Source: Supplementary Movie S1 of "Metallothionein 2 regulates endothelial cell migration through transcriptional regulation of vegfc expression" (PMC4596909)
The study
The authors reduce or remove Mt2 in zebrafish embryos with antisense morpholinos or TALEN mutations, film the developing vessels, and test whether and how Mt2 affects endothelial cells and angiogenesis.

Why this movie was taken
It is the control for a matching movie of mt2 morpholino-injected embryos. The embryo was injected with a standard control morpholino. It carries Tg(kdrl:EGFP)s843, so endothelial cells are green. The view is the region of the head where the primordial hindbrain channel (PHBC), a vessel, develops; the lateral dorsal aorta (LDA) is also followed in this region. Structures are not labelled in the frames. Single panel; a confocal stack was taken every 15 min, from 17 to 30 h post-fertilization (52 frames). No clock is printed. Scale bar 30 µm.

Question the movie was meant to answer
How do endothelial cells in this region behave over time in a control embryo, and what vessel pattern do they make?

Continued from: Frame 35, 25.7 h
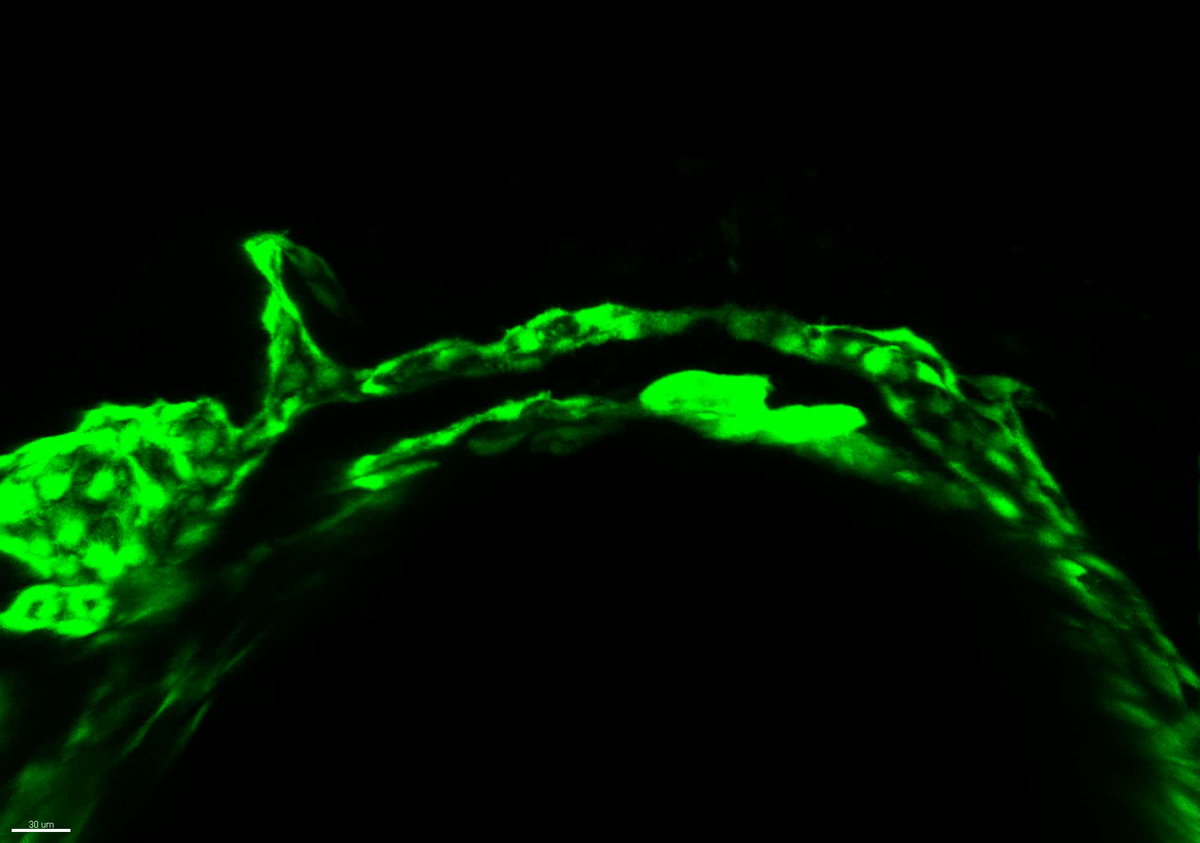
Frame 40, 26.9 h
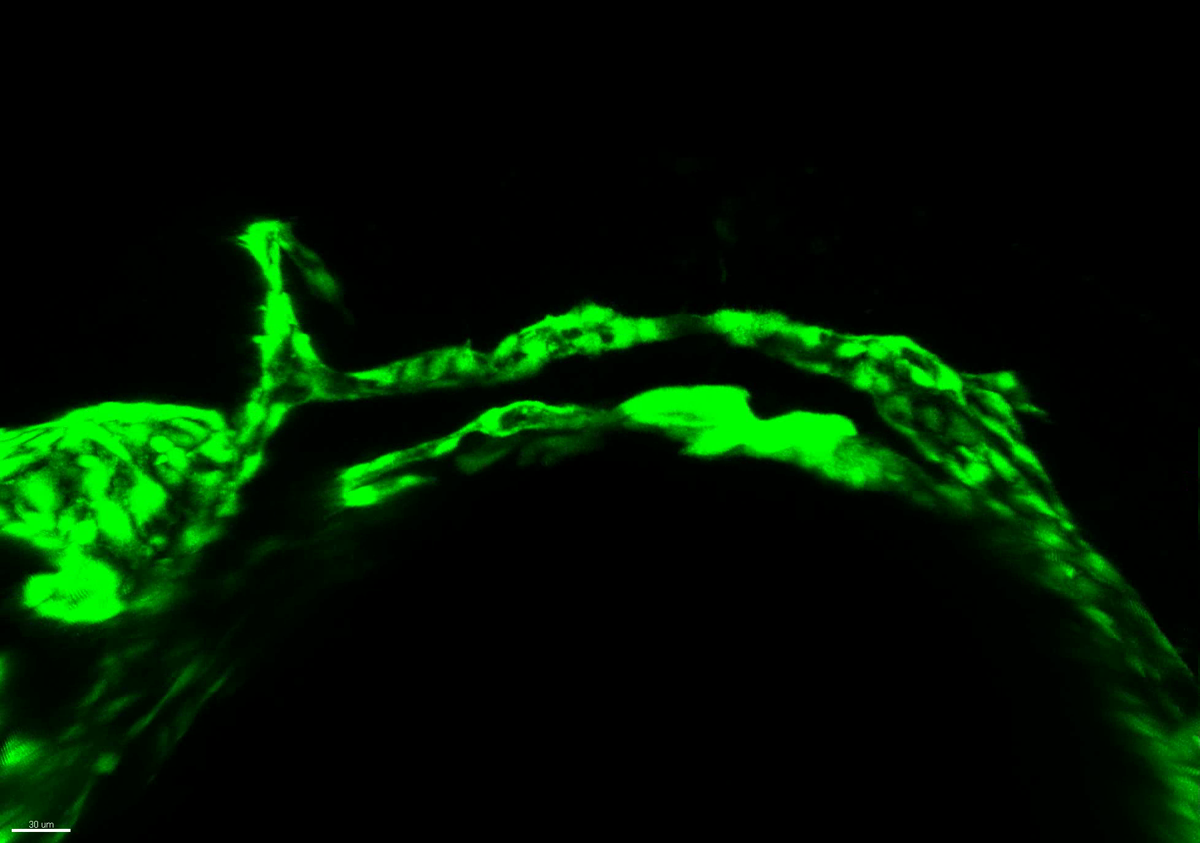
The endothelial cells have stopped extending the outer cord and are now remodelling it. The join at the crest holds, and EGFP rises on its far side until only a short, dim segment remains, probably as cells crowd toward the new contact. Dark compartments become clearer in the far-side mesh, and short spikes, probably filopodia, appear on the upright near-side strand from about 26.4 h. From about 26.7 h its tip also sends out fine processes, and the dim branch hanging from it reaches about 60 µm. The presumed MCeV is therefore still growing while the PHBC candidate matures.

The inner cord, still separate, gains an oval, bright-rimmed space by 26.9 h. This could be a local lumen, or two strands parting.

The looped cluster's outer edge smooths into a dome, and many of its rounded bodies give way to elongated, interwoven cells. Its lower lobe loses its ring by 26.4 h and becomes compact, so a steadily opening cavity is not supported. Fine scan-line ripples inside the lobe at 26.4 to 26.9 h may mean movement during scanning. The tissue at the yolk edge still ripples at the same times, so the lobe may simply be shaken by a heart beating close by. In other zebrafish the optic vein sprouts from the ventral part of the PMBC [PMC5405983], and this lobe could be that region. Flow remains unproven.

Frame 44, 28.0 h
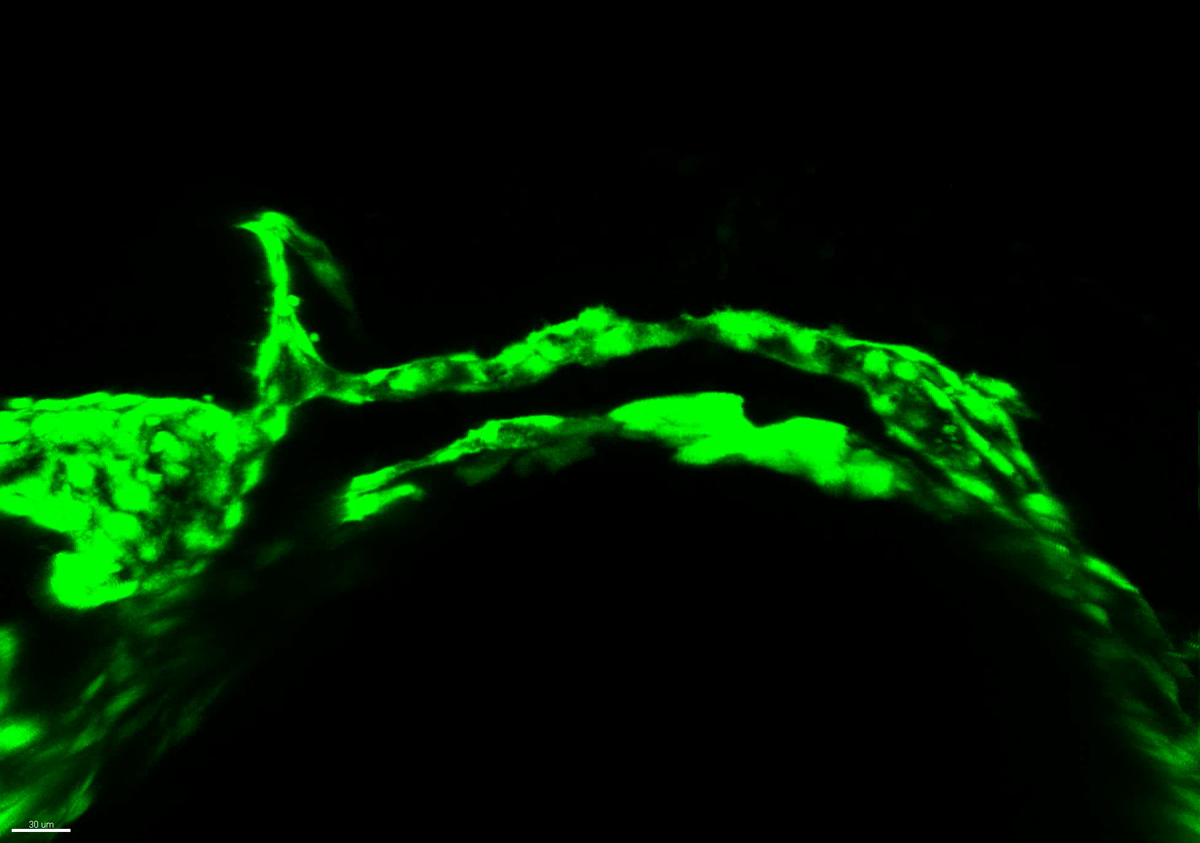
The outer cord's endothelial cells are refining its shape rather than lengthening it. The PHBC candidate stays unbroken, and its near-side stretch becomes more even in width as a spike is lost by about 27.5 h. Bright bodies, probably nuclei or thick cell centres, alternate with dimmer spaces, consistent with cells flattening around an early lumen, though flow is not visible. The crest join thickens from about 2 to 4 µm to 8 or 9 µm by 27.5 h and brightens, so the new contact is being reinforced, although it is still thinner and dimmer than the cord on either side. Small rounded protrusions appear beside the upright strand from 27.2 h; these may be filopodial tips or blebs. None becomes a branch, but the dim process from the strand's tip keeps lengthening, to nearly 70 µm.

In the inner cord, the oval space stays outlined until about 27.7 h but its inside fills with weak, uneven EGFP by 28.0 h, so a stable lumen there is not supported.

The looped cluster's cells keep rearranging: its dome flattens, a row of elongated cells sharpens its yolk-facing edge, and a darker area beside it becomes broader, possibly a venous cavity. The lower lobe shifts toward that edge and again opens and fills, as a rearranging tissue, or one pushed by a neighbouring heart, might.

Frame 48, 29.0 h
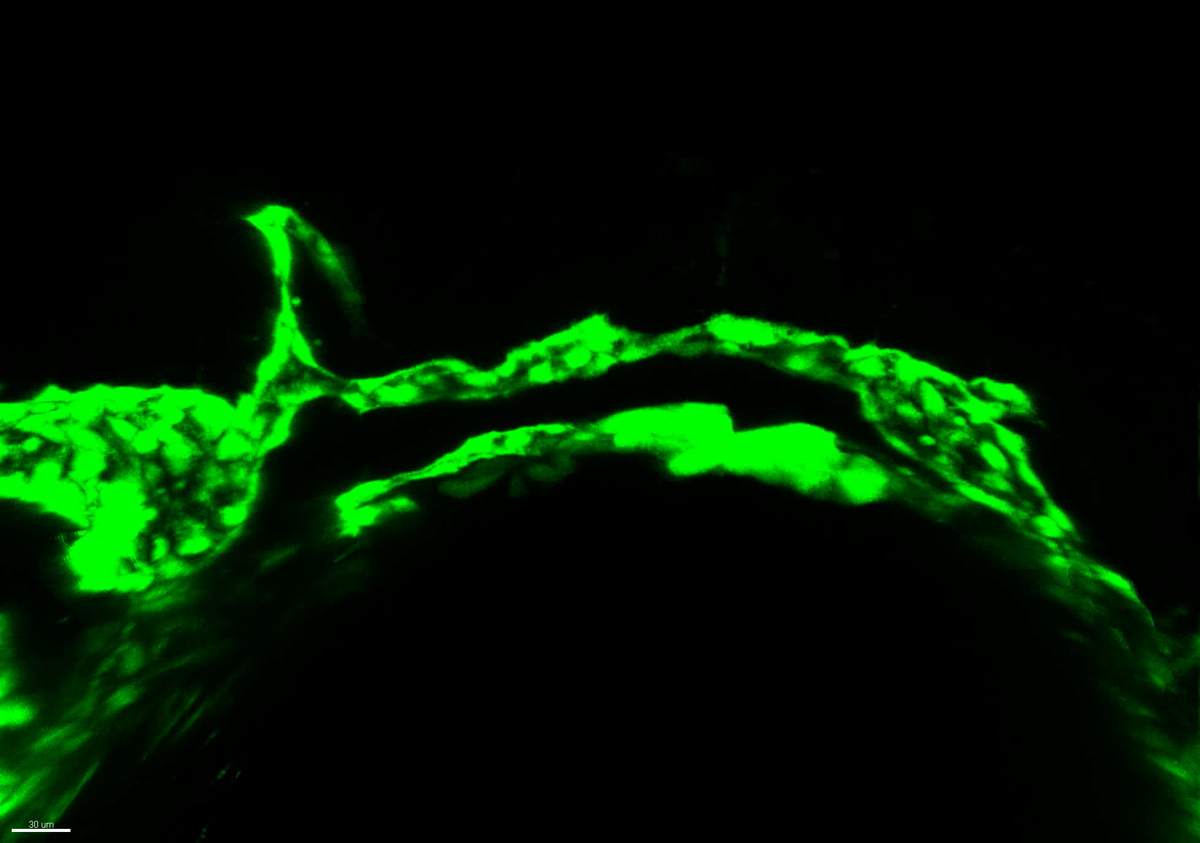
The endothelial cells keep the vessel layout fixed and continue to refine its walls. In the PHBC candidate, small dark compartments outlined by EGFP become clearer along the near-side stretch and in the far-side mesh from about 28.5 h, as if cells were flattening around a lumen or leaving gaps between them. The crest join stays whole at about 10 µm thick, so the contact made at 25.7 h has been consolidated. The upright strand narrows and loses most side spikes, so those protrusions have not become branches, while the dim process from its tip reaches nearly 80 µm. The inner cord stays separate and changes little.

The looped cluster changes most. Its yolk-facing cells align into a smooth, nearly continuous edge around the darker area, consistent with a forming venous wall. The lower lobe progressively merges with the bright core instead of opening again. Scan-line ripples along its margins at 29.0 h again suggest movement, which a nearby heartbeat or passing blood would cause.

The first sign of flow is outside the cords. From 28.2 h small, streaked flecks appear over the yolk surface in every frame, each time in different places, where there were almost none before. They are probably blood cells carried across the yolk toward the heart, faintly labelled or autofluorescent. Nothing comparable shows that blood runs through the PHBC candidate.

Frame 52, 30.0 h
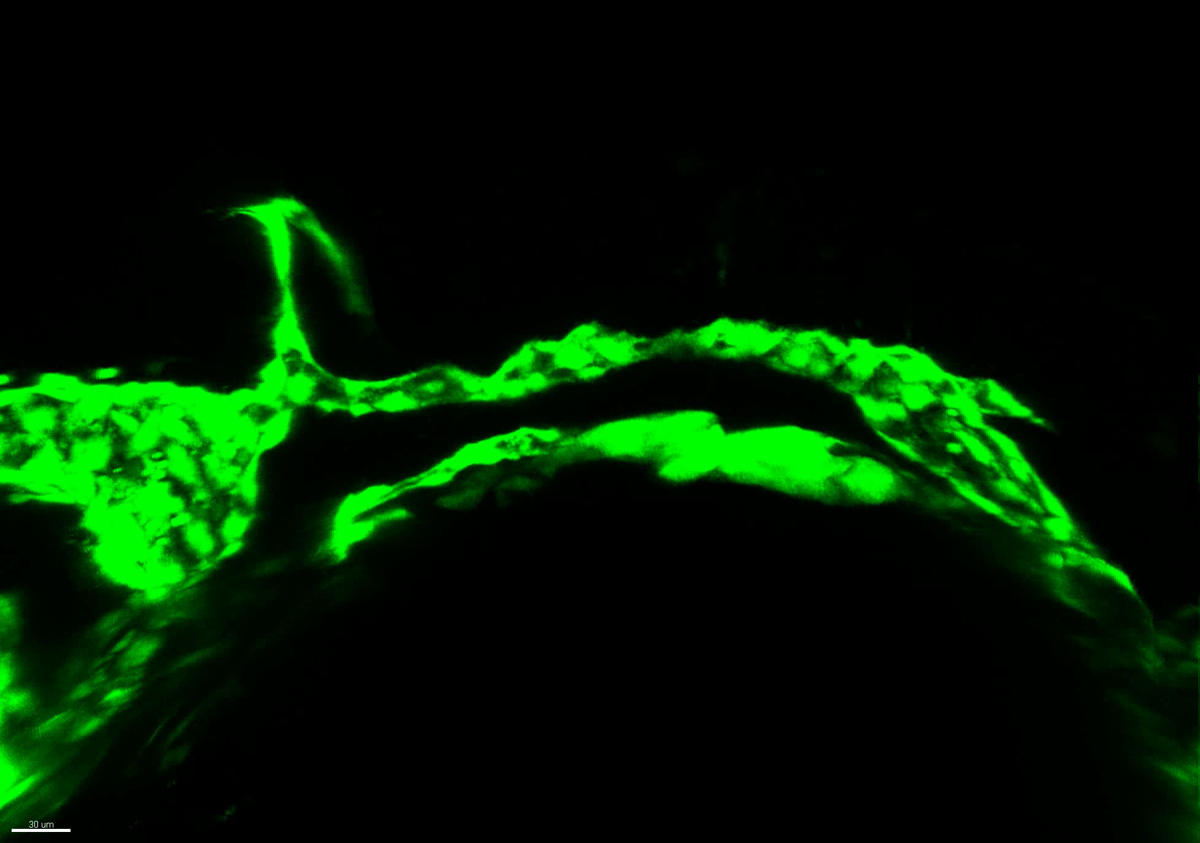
The endothelial cells end the film with the layout unchanged, and the outer cord becomes more tube-like. In the PHBC candidate, the pinched stretch beside the upright strand widens into two roughly parallel walls around dark compartments by 30.0 h. This supports lumen formation, probably by cell flattening and rearrangement. The crest join stays intact, still dimmer than its neighbours. The fine processes at the upright strand's tip, probably filopodia, are now at their longest, and its dim branch measures about 80 µm, so the presumed MCeV is still extending.

In the looped cluster, small oval bodies, under 10 µm long, appear from 29.5 h and change position between frames. Flecks also keep appearing over the yolk, so these could be blood cells entering a venous cavity of the presumed PMBC, though cell fragments or focus shifts could look similar. Those outside the dome stay nearly in place, so they are not evidence of flow. The lower lobe rounds up but gives no new sign of movement.

The inner cord's lobes flatten, still separate from the outer cord. This control therefore makes two distinct tracks, probably LDA and PHBC, the outer one joined at its head end to the presumed PMBC and MCeV, for comparison with Mt2 loss.

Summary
Angioblasts assemble cranial vessels by elongating, joining into cords and reshaping into tubes. The kdrl:EGFP reporter shows where these cells lie, although its rising signal makes some growth ambiguous. At 17.0 h the cells form separate groups along the presumed yolk. By 19.3 h most have linked into an inner cord, and by about 21 h a second, outer tier is forming. Its crest tip advances until about 22 h, then waits; the dim gap stays near 30 µm to 24.4 h and is bridged at 25.7 h. The cells then remodel the cord rather than extend it: the join thickens from about 4 to 10 µm, and paired walls around dark compartments become clearer by 30.0 h, suggesting lumen formation. The inner cord's near-side link weakens from about 22.1 h, and the cord stays separate from the outer one. A dense near-side cluster, probably the PMBC, grows and connects to the outer cord beside an upright strand, probably the MCeV, whose tip adds a branch about 80 µm long. Ripples in scanned tissue suggest a heartbeat from about 24.5 h, and flecks over the yolk suggest circulating blood from 28.2 h. The guidance cue is not tested, and flow in the PHBC candidate is unproven.

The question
The movie answers this largely. It shows the behaviour of the endothelial population: dispersed groups (17.0 h) align and join into an inner cord (19.3 h), then build an outer cord (24.1 h) that becomes continuous (25.7 h, still so at 30.0 h) and probably begins to form a lumen. The final pattern is two separate tracks along the arch, with an upright branch and a dense cluster at the head end of the outer one. Calling these LDA, PHBC, MCeV and PMBC fits known anatomy, in which the MCeV rises where PMBC and PHBC meet [PMC13078597], but nothing is labelled. Most cells cannot be followed reliably at 15 min intervals. One control embryo cannot show what Mt2 does. In the matching morphant movie an inner cord also forms, but the crest gap is still open at 30.0 h; replicates are needed to trust the difference.

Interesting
1. The outer cord closes from both sides after about two hours with little narrowing, and its join then thickens but stays dimmer than its neighbours. It may be a young anastomosis with few cells. I am confident of the closure and less sure why it waits. Photoconverting each side and imaging VE-cadherin or ZO-1 junctions would test it.

2. The inner cord forms a near-side link by 19.3 h, but the link thins and is interrupted from about 22.1 h. A dim strand can still be traced there later, and the morphant keeps such a link to 30.0 h, so the vessel may have sunk deeper rather than broken. Confidence is low to moderate. Nuclear-reporter tracking through deeper stacks, with arterial and venous markers, would separate these options.

3. Tissue at the yolk edge ripples from about 24.5 h, nearly four hours before flecks appear over the yolk at 28.2 h. This could be the delay between first heartbeats and blood cells circulating through this view; confidence is moderate. It would also mean that the outer cord closed before that flow was visible. Fast imaging with gata1 and cardiac reporters would test this, and blocking contraction with a tnnt2a morpholino would show whether the cord's compartments need flow.

